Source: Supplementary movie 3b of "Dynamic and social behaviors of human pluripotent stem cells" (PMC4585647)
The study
The authors use non-invasive time-lapse imaging and semi-automated tracking software, the Cell Moment Tracker (CMT), to measure the behaviour of single human pluripotent stem cells during culture and differentiation.

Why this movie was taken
Single cells dissociated from human embryonic stem cell colonies were plated at three densities on matrigel-coated plates. This is the low-density condition (1,500 cells/cm2) with CMT tracking drawn over the raw movie 3a. The line (H9 or H1) is not stated for this movie. It is one greyscale field from a Nikon Biostation incubator microscope (37 °C, 5% CO2), with medium changed every 24 h. The cells were reported as labelled with the pluripotency dye CDy1, but no separate fluorescence channel is evident here. Black outlines, coloured ellipses, numbers and small circles are software overlays, not stains; their exact meanings are not given, but they probably mark cell boundaries, fitted shapes, track identities and tracked positions. Images were acquired every 10 min; the printed clock runs from 0 to 5880 min. About half the file's frames are repeats. No scale bar.

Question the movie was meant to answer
How do sparsely seeded cells move, change shape, divide and survive over about four days, and can software follow them individually?

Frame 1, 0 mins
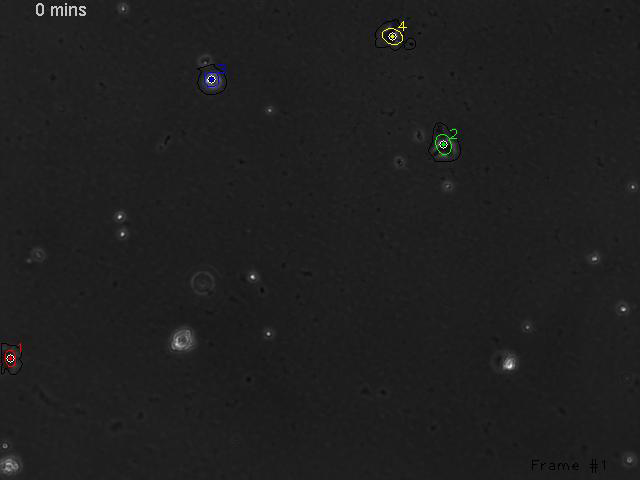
Human embryonic stem cells normally live as tightly packed epithelial colonies, joined by E-cadherin junctions and gripping matrix through integrins. In other work, breaking them into single cells removes those junctions and drives Rho/ROCK-dependent actomyosin hypercontraction, with blebbing and often death. A survivor must attach to the laminin-rich matrigel, spread by pushing out actin-based lamellipodia, and then crawl, divide or meet another cell. Sparse plating probes how well it manages without neighbours, over a span long enough for several divisions, since these cells typically cycle in under a day or so.

At the start, the population is a handful of isolated cells, and the software follows four. Cells 2 and 4 have already attached and begun to spread: their outlines are thin and angular, and cell 2 tapers to a point on one side, probably a protrusion or a trailing attachment, though one frame cannot say which. Cell 3 is rounder, consistent with less complete spreading; cell 1 is cut off by the field edge. Several cell diameters or more separate them, so contact support is absent. The untracked bright, compact bodies are probably rounded, unattached or dying cells, and the small specks probably debris from dissociation. Pluripotency cannot be judged here, because no CDy1 signal is separately visible.

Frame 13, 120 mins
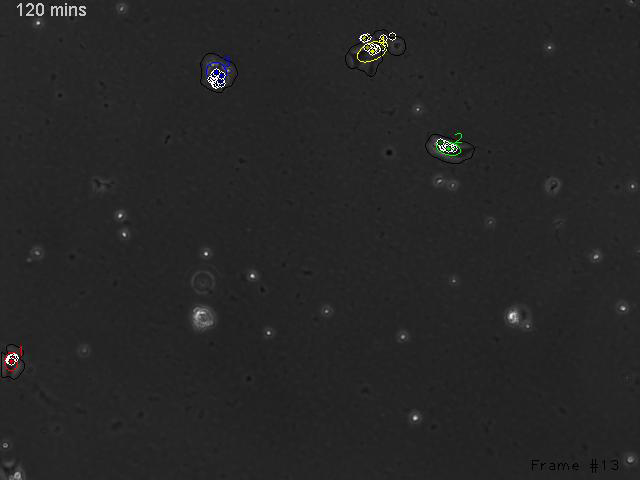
The attached cells are now testing the matrix around them, repeatedly remodelling their edges but gaining little ground. Cell 2 loses its original taper, stretches by about 60 min along a new, oblique axis, then shortens slightly, while its tracked positions stay clustered. That suggests protrusion at both ends without one stable front, probably Rac-driven actin assembly opposed by myosin pulling on integrin adhesions. The early taper was therefore transient and did not mark a lasting direction of travel.

Cell 4 is the most mobile, yet its path doubles back and nets less than about one cell length. Its outline now includes a side lobe, which could be a protrusion or an adjoining small body. Cell 3 changes from round to angular and broader, supporting continued spreading; cell 1 barely moves.

Two untracked bright bodies shifted within the first 20 min, then stayed put without spreading, consistent with loosely held cells moved by fluid. No tracked cell has divided or joined another.

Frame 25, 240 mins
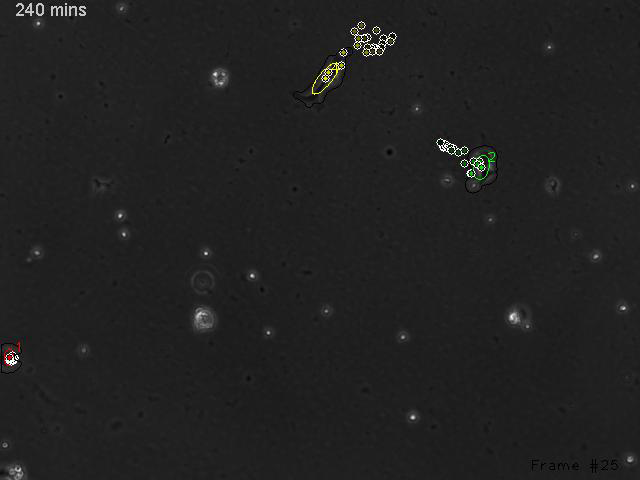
The population is splitting: two cells begin to travel while one abandons its hold on the matrix. Cell 3 is still spread at 180 min, but by 200 min it has collapsed into a bright, compact body, and its track ends. It stays lobed and undivided at 240 min, favouring blebbing and probable apoptosis through ROCK-driven contraction. Mitotic rounding remains possible, since only recovery or daughters would settle it.

Cell 2 now advances along its oblique axis, then turns and elongates across its former path, so a front can persist for tens of minutes before being rebuilt elsewhere. It touches a pair of small bodies at about 220 min; by 240 min one appears displaced with it, suggesting adhesion and dragging.

Cell 4 does the same on a smaller scale. Its process reaches a separate small body at 120 min, and by 130-140 min that body lies against the cell and moves with it. The cell wanders locally until about 200 min, then stretches and moves steadily toward its narrow leading protrusion. Cell 1 stays put.

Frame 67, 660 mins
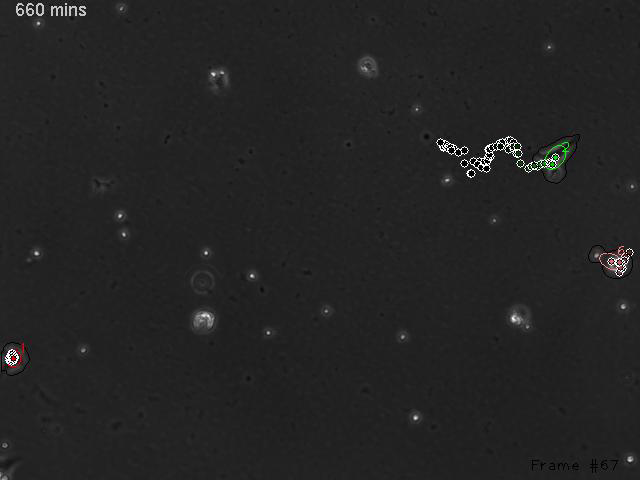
Survival, migration and cell-cycle progress are now diverging. Cell 4 apparently loses its grip: it reverses its steady run by 310 min, and by 380 min its track has ended and a bright, compact body lies in its place. It becomes a ring, then a granular disc, and neither respreads nor yields daughters by 660 min, too long for ordinary mitotic rounding, so death is likelier.

Cell 2 moves by repeatedly rebuilding its front. It sends out a thin process at 310 min, advances that way by 380 min, then reorients around 520 min and follows a new course. This fits alternating protrusion, adhesion and myosin-driven rear retraction. By 660 min it has reached another small body, no longer separately visible; it may be underneath, carried along or engulfed.

Cell 6 crawls in from the field edge at about 570-590 min and draws itself into a smooth, bright ring by 650-660 min. That is what a cell entering mitosis would look like, although one still image of rounding cannot exclude detachment. Its two-lobed outline is not a division, since the second lobe is a small body that was already there. Cell 1 stays attached and barely moves.

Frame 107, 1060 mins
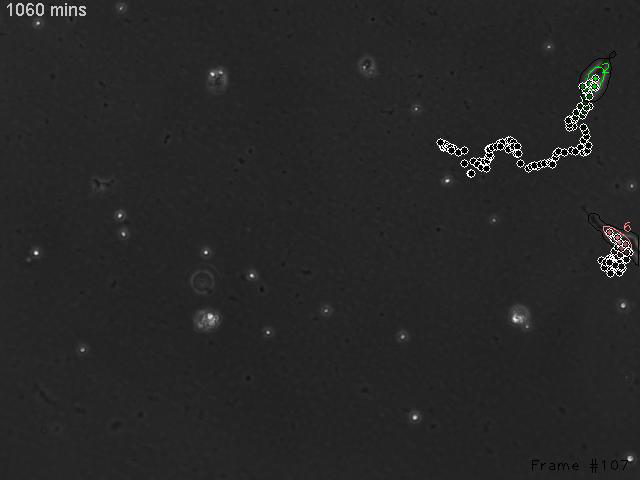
The first division is seen: cell 6 splits into two daughters. It is a bright ring by 710-740 min, pinches into two adjoining rings at 750, and by 760 both daughters have flattened on opposite sides of the bright granules the mother carried. Mitotic rounding probably comes from cortical actomyosin tension with most integrin adhesions released, and the daughters regrip within about 10 min. They stay touching, then shift to the field edge by about 890; by 1060 a long, thin process remains in view from a body the edge cuts off, so the second daughter may lie outside.

Cell 2 keeps crawling by cycling between broad and stretched shapes. It spreads broadly by 730 min, turns by 790, extends a tapered process by 860, then shortens and widens before tapering again at 1060. It gains about two cell lengths, fitting Rac-driven protrusion and new adhesion alternating with myosin-driven rear release. The small body it reached is not left behind, so carriage or engulfment is likely.

Cell 1 reaches the edge and disappears between 930 and 990 min, probably by crawling out. A cell loaded with bright granules enters only briefly; labels 7 and 29 both mark it, so the new number is no birth. The compact bodies remain unspread.

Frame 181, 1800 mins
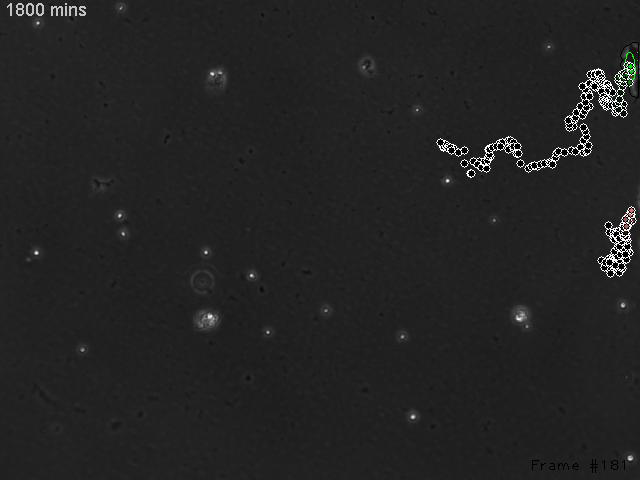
Cell 2 divides, ending its life as a single cell. It rounds up at 1090 min, shows a dark bar across a bright sphere at 1120-1130, probably the metaphase plate, pinches into two adjoining rings at 1160, and by 1180-1190 both daughters are spread. Rounding to separation takes about 70 min. Other time-lapse work found that only about a third of karyotypically normal cells that survived low-density plating went on to divide, so this cell has passed a real bottleneck [PMC4110749].

The sisters stay together. They pivot about a cluster of bright granules between them, stretch end to end by 1360-1390, contract into one rounded mass at 1420-1540, and separate again into two bodies with a shared junction by 1600-1690. E-cadherin probably holds the junction while each cell's Rac-driven edge pulls outward, so the pair turns back and covers little net ground. At 1800 it lies against the field edge. The software follows both as label 2.

Cell 6's long process is largely withdrawn by 1270-1310; the cell broadens, slips almost out of view, reappears stretched along the edge at 1680 and is out again by 1800. The compact bodies still have not respread.

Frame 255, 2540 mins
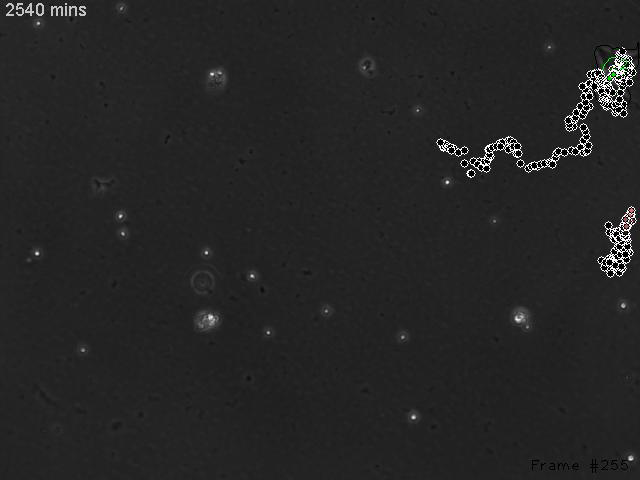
Cell 2's daughters remain a two-cell unit that has stopped travelling: for about 12 hours they rebuild their edges within roughly one cell length. Two dark cell bodies, each with its own nucleus where in full view, stay joined at a spot marked by bright granules. The sisters swing around that spot as first one and then the other extends: one sends a lobe inward by 2170 min, both lie against the field edge at 2270-2310, the lower extends a narrow process by 2430, and at 2540 they sit side by side with several corners. Opposing Rac-driven edges probably pull on the shared, cadherin-linked junction, so neither sister can carry the pair far. The multi-cornered outline is therefore two cells' protrusions rather than one cell with many fronts.

Neither sister rounds up for division in this interval, so both are probably still in interphase about 23 hours after they formed. The tracker still counts them as one object.

An untracked spread cell appears at the opposite edge at about 2300-2450 min and is gone again, so at least one other crawling cell survives nearby. Cell 6's family is not seen again, and the compact bodies still do not respread, strengthening the case for death.

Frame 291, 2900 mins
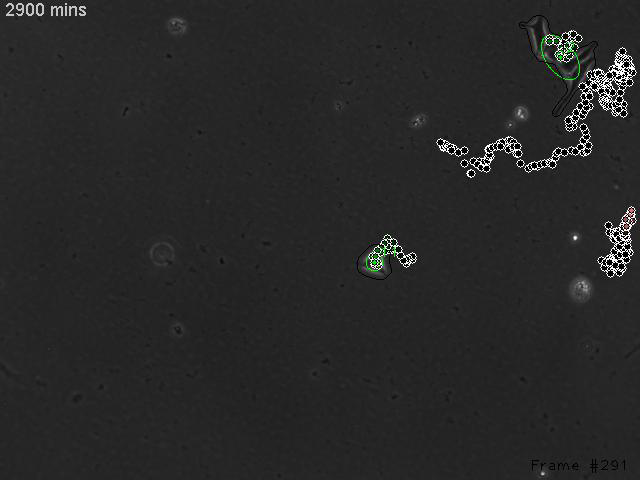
Cell 2's family goes from two cells to four. One sister rounds up at 2720-2740 min and becomes two adjoining bright rings at 2750, about 26 hours after the first division, a little longer than the under-24-hour cycle reported for these cells [PMC4110749]. The group then narrows into a tight crescent in which one more rounded, bright cell shows at about 2870; by 2890-2900 four separate cells lie in a chain, so the second sister has probably divided too, hours after the first. Both sets of daughters keep contact, as expected if cadherin junctions re-form as cells respread.

A settling cell also gains a grip on the matrix. Cell 11 is a bright ring at 2600 min, where no body lay at 2580, then flattens within about 20 min and becomes angular by 2900 while crawling about one cell length along a curved path. Its origin is unknown, so death inferred from rounding alone was too strong.

Most loose bodies are displaced or gone by 2600, consistent with a medium change. Fixed marks on the substrate shift with them at about 2570, so most of the family's apparent jump is a shift of the field rather than migration.

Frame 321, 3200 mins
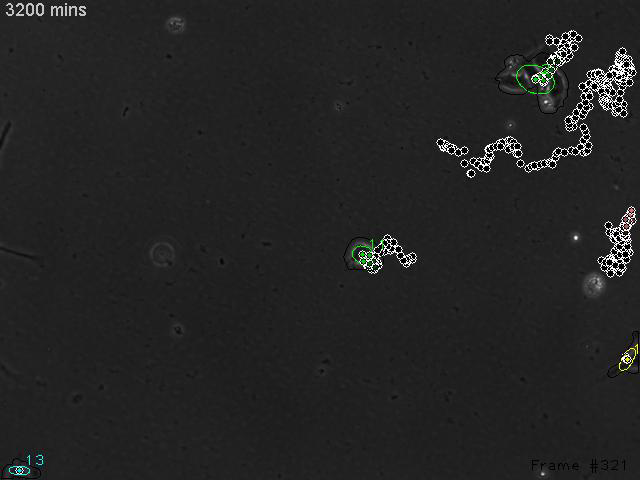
The four descendants of cell 2 draw together from a chain into a cluster. They lie end to end at 2930 min, stand side by side like a palisade by 2960-3020, and form a compact group with several outward tapers by 3170-3200. Each cell still protrudes on its free side, which in other cells is favoured when cadherin contact damps Rac locally, and the group as a whole advances about half its length. Collective movement here is therefore the sum of several cells' pulls, although the tracker draws one outline and one centre.

The cluster also collects debris. The nearer loose granular body touches it at about 3110-3140 and from then on travels with it; the farther one creeps closer and adheres by 3200. Adhesion and dragging fit both, and engulfment of fragments cannot be judged.

Cell 11 rounds its outline around 2950, then reshapes within less than a cell length, still attached. More cells push in from opposite field edges by 3200, with no parent nearby, so they probably crawled in. No member of the cluster is seen to round up for division in this interval.

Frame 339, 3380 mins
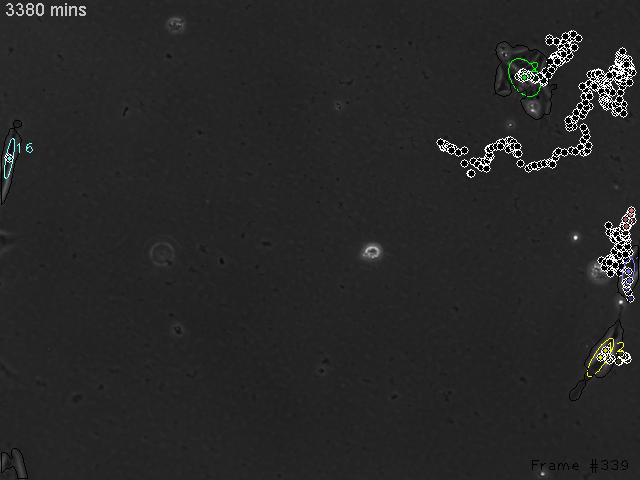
Cell 11 lets go of most of its matrix contact and rounds up. It shrinks while still attached until 3300 min, becomes bright and lobed by 3320, and is a compact, ring-like body by 3380. Actomyosin contraction is probably outrunning integrin adhesion. The lobed stage hints at blebbing and death, but mitotic rounding is equally open, and this cell has already recovered from a rounded state once; only daughters or respreading would decide.

Meanwhile cell 12 crawls in from the field edge and stretches into a spindle with a process at each end. From about 3300 min one process runs as a thin thread to a cell just inside the edge, meeting it at a small bright body; the link is still in place at 3380, so the two cells are tethered for over an hour. Whether this is a junction or both cells holding the same debris cannot be told.

Cell 2's four descendants keep trading arms: the long arm at 3290 belongs to one member and is withdrawn by 3380, with only a small net advance of the group. Granular debris still rides on its edge. At the opposite edge label 14 first marks one cell and then a slender neighbour above it; label 16 is that neighbour, not a daughter.

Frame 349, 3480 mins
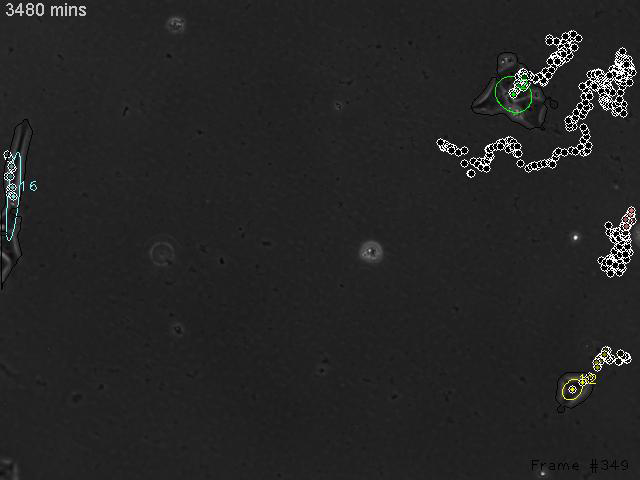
Cell 12 turns its spindle polarity into real travel once its tether breaks. The thin process linking it to the neighbour holds until about 3400 min, is free and shrinking at 3410-3440, and is gone by 3450-3460, while the opposite process persists; the body then shifts about one cell length that way and is compact but still spread at 3480. Probably the tether balanced pull from the other end, and its release let integrin adhesions at the far tip and myosin draw the body forward. Repulsion after contact is another possibility.

That neighbour draws a granular, rounded body out of view by 3450-3460, probably by adhesion and dragging.

The rounded body that was cell 11 changes from a bright ring to a softer disc with a granular centre. With neither daughters nor a spreading edge, death becomes much more likely than mitosis.

Cell 2's four descendants tighten into a tile-like patch with visible borders and one nucleus each, and they advance only slightly. Debris sits at their edge and where they meet. Along the opposite field edge several slender cells touch end to end by 3480, so the second segment in outline 16 is a neighbour and no proof of division.

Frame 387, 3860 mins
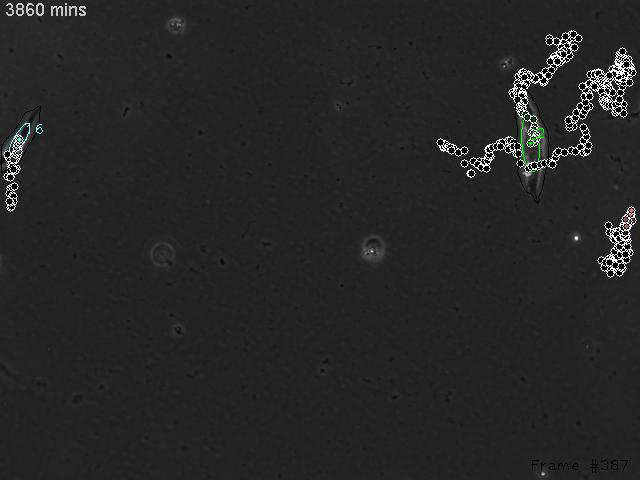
Cell 2's family contracts into one compact body and then stretches out again. The four spread cells pull in their arms from about 3640 min; by 3710-3730 no borders can be seen and the outline is rimmed with brightness, having lost about a third of its area. One member rounds at about 3650-3680, a probable mitosis, but the tight packing hides daughters. Myosin tension carried across cadherin junctions would compact a group this way, and so would several cells loosening their grip to divide at nearly the same time. The mass drifts away from its old site, mostly between 3610 and 3800, and by 3860 is drawn into a spindle with a taper at both ends. It leaves one granular body behind, so that one was stuck outside rather than engulfed; other debris stays attached.

Cell 12 migrates persistently. It keeps its process ahead of it, covers roughly three cell lengths in about 250 min and crawls out of view by about 3800 min, probably with Rac activity held at one front while myosin releases the rear.

The slender cells at the opposite edge separate by about 3640, so their contact was temporary. The body that was cell 11 stays rounded for some eight hours with its granules displaced, which makes mitosis very unlikely and favours death.

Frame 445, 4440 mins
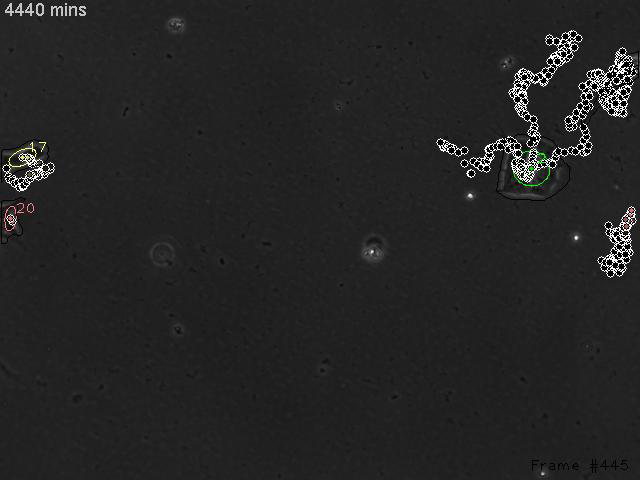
Cell 2's family reopens as a small epithelial patch with about twice as many cells. The spindle broadens from 3920 min, borders return by 3980-4020, and seven or eight cells can be told apart at 4100-4150, up from four before compaction. Most of a third round of division therefore happened while the group was tightly packed, probably between about 3650 and 4080 min. Cells slide past each other, with two lobes pulling apart at 4100-4190, then the patch rounds up into a polygon by 4440, its recent positions clustered. Several outward-pointing edges share one central load, so their pulls largely cancel. Bright debris has gathered at the centre where the cells meet.

At the opposite edge cell 17, possibly cell 16 re-identified, is really two slender cells side by side at 4110-4200. They push in together, stretch furthest at about 4250 and draw back by 4440, while label 20 marks another cell below. Growth along that edge is therefore a small group as well.

The small bright body now near the patch crossed the field from afar after 4150, so passive drift is likely. The body that was cell 11 still does not respread.

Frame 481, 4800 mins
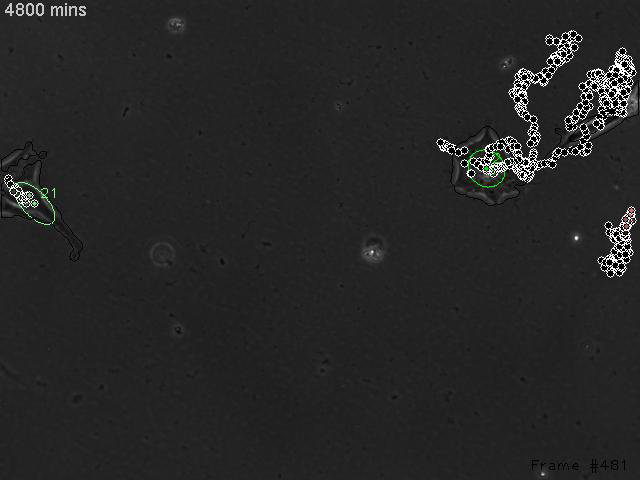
Cell 2's colony now travels slowly as a sheet while adding to its numbers. It gains a little over half its width, fairly steadily after 4500 min. One cell at its margin rounds with a bright rim at 4540-4550, stands out as a small dark body at 4560-4570 and has flattened back by about 4590-4620, a probable mitosis although two daughters are not cleanly separated. By 4730 about eight to ten nuclei ring the central debris, each cell with its own outward taper, so the star-shaped outline is a rosette of cells pulling outward from shared junctions. Slightly stronger adhesion on one side would be enough to carry the whole.

Cell 17's group withdraws almost out of view by 4500. Cell 21 then marks cells pushing in obliquely, one with a long, knob-tipped process from 4680 to 4800; the branched second segment is another cell, since separate borders and nuclei show by 4740-4800.

A spindle cell stretches in from the opposite edge from about 4640, its tip pointing toward the colony but without contact. Rounded bodies away from the colony remain unspread.

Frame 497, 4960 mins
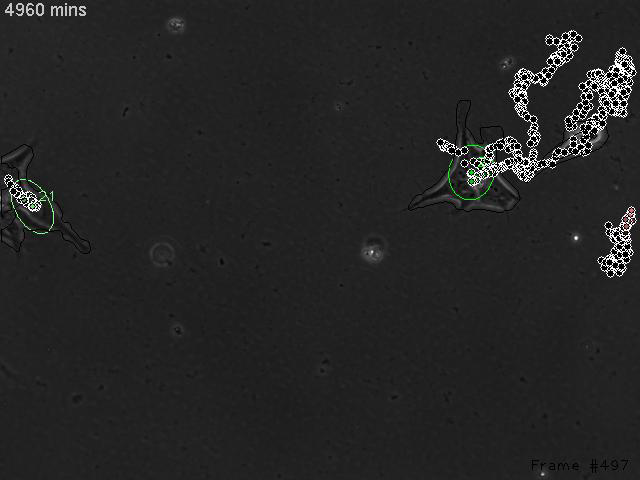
Cell 2's colony nearly stalls as its marginal cells pull in three directions. The polygon narrows by 4850 min and by 4930-4960 is drawn into three long, tapered arms, while its centre gains well under half its width. The arms are stretched cells or pairs of cells, with nuclei in the body behind them. Each probably protrudes from well-anchored corners while tension along the concave edges between them is borne by cell junctions, so the arms hold the colony in a tug-of-war.

The newcomer is not one cell but a short chain: a spindle-shaped leader with its own nucleus, a clump of bright granules behind it, and a second cell trailing beyond the edge. The leader lengthens toward the colony from 4880. Between 4940 and 4960 the rear cell lets go, rounds into a bright ring against the clump, and the whole chain comes into view, its fastest advance here. The leader's tip now lies close to the colony's corner, with a gap still visible.

Cell 21's outline covers several cells along the opposite edge, including a large, flat one with a conspicuous nucleus; its long process extends furthest at about 4890 and then shortens with little net travel.

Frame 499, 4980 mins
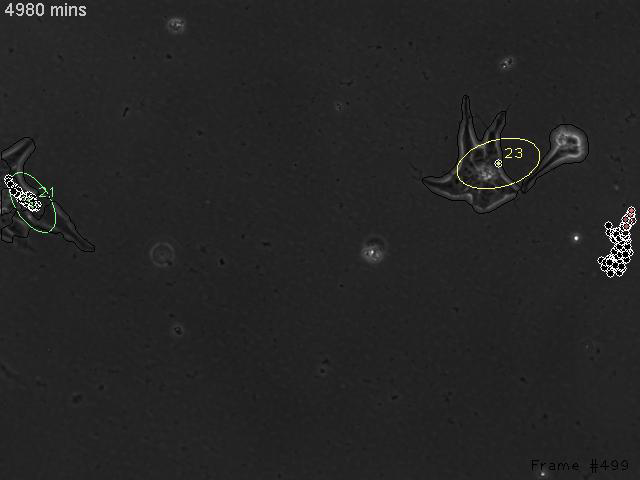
The newcomers reach cell 2's colony, so its long isolation in view ends. The leader's tapered tip closes the last gap and lies against the colony's near corner by about 4980 min. Behind it, the trailing cell remains rounded and bright against the granular clump, its rim beginning to open on one side. Probably the tip is anchored, to matrix or to the colony, while myosin pulls up a rear that has let go; early mitotic rounding could look the same, and an E-cadherin junction cannot be judged here. The software merges everything as object 23, so the end of track 2 means neither death nor division.

The colony barely moves its centre. Two tall, parallel arms now stand on its free side, each a stretched cell, while the far arm shortens slightly and the corner facing the newcomers stays put. Meeting other cells has not visibly changed its behaviour in 20 min.

This matters for clonality: until now every cell in the group appeared to descend from cell 2, but with this contact the colony begins to mix with cells of unknown origin. Cell 21's group at the opposite edge shows little net travel.

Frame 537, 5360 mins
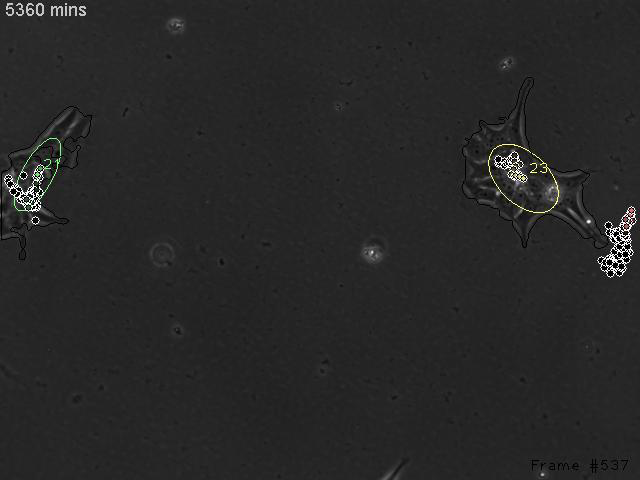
The newcomers and cell 2's colony turn a tip touch into a broad, lasting contact and become one colony. The trailing cell respreads by 5000 min, so its rounding was temporary; by 5040 one newcomer reaches upward while the leader holds the bridge and spreads a third arm, with the granular clump between them. The bridge shortens by 5110-5130 and the newcomers lie against the colony by 5170. Myosin probably pulled them along the anchored arm, and E-cadherin may now hold the interface, though no junction marker is visible. Other work found that contact with neighbours raises the chance that these cells divide and survive [PMC4110749].

The newcomers' arms then form mainly on their free side, reaching a loose speck by about 5250. The original colony's cells slide into rows, one rounding with a bright rim near the contact at about 5100, and around fifteen or more nuclei can be counted in the joined colony by 5360; most must be descendants of cell 2. A trailing arm is withdrawn through a thin retraction fibre.

At the opposite edge, cell 21's group also grows. Its large, flat cell with a single conspicuous nucleus sweeps around the margin beside a slender neighbour.

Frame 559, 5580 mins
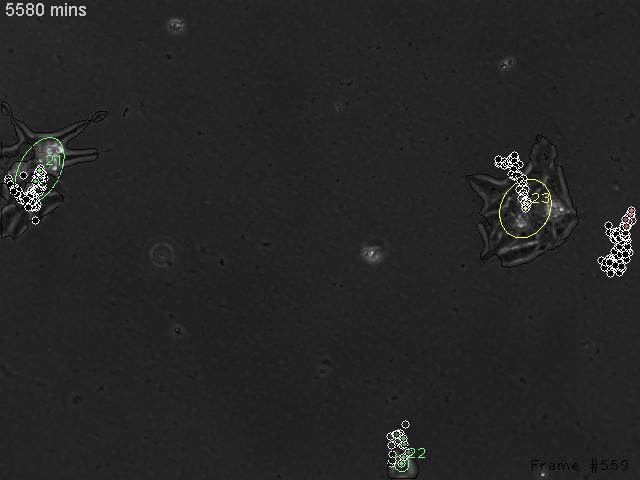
The joined colony draws in its longest arms and rounds up slightly without losing spread area. The tall arm is withdrawn by 5400 min and the newcomers' outer arms by 5470, but the outline shrinks by less than a tenth, so this is a change of shape more than true compaction. The bright, thick spot at the margin is the newcomers' granular clump brought to the edge as their arms shorten, not a cell rounding for mitosis. Inside, many cells with separate nuclei and borders are packed around two such clumps. The loose speck comes inward with the retracting arm, suggesting adhesion. From 5540 marginal cells send out fresh lobes, and the colony shifts under half its length.

Cell 21's group shows the sharper event. Its large, flat cell and a slender neighbour draw together at 5410-5450 into a thick, bright-edged arch held by long, knob-tipped arms, and at 5560-5570 a bright granular mass appears where the arch stood. A cell there has probably rounded and begun to die under tension, though piling-up of debris could look similar.

Cell 22 crawls in from the field edge at about 5400, tapers toward the colony at 5510, then retreats without contact.

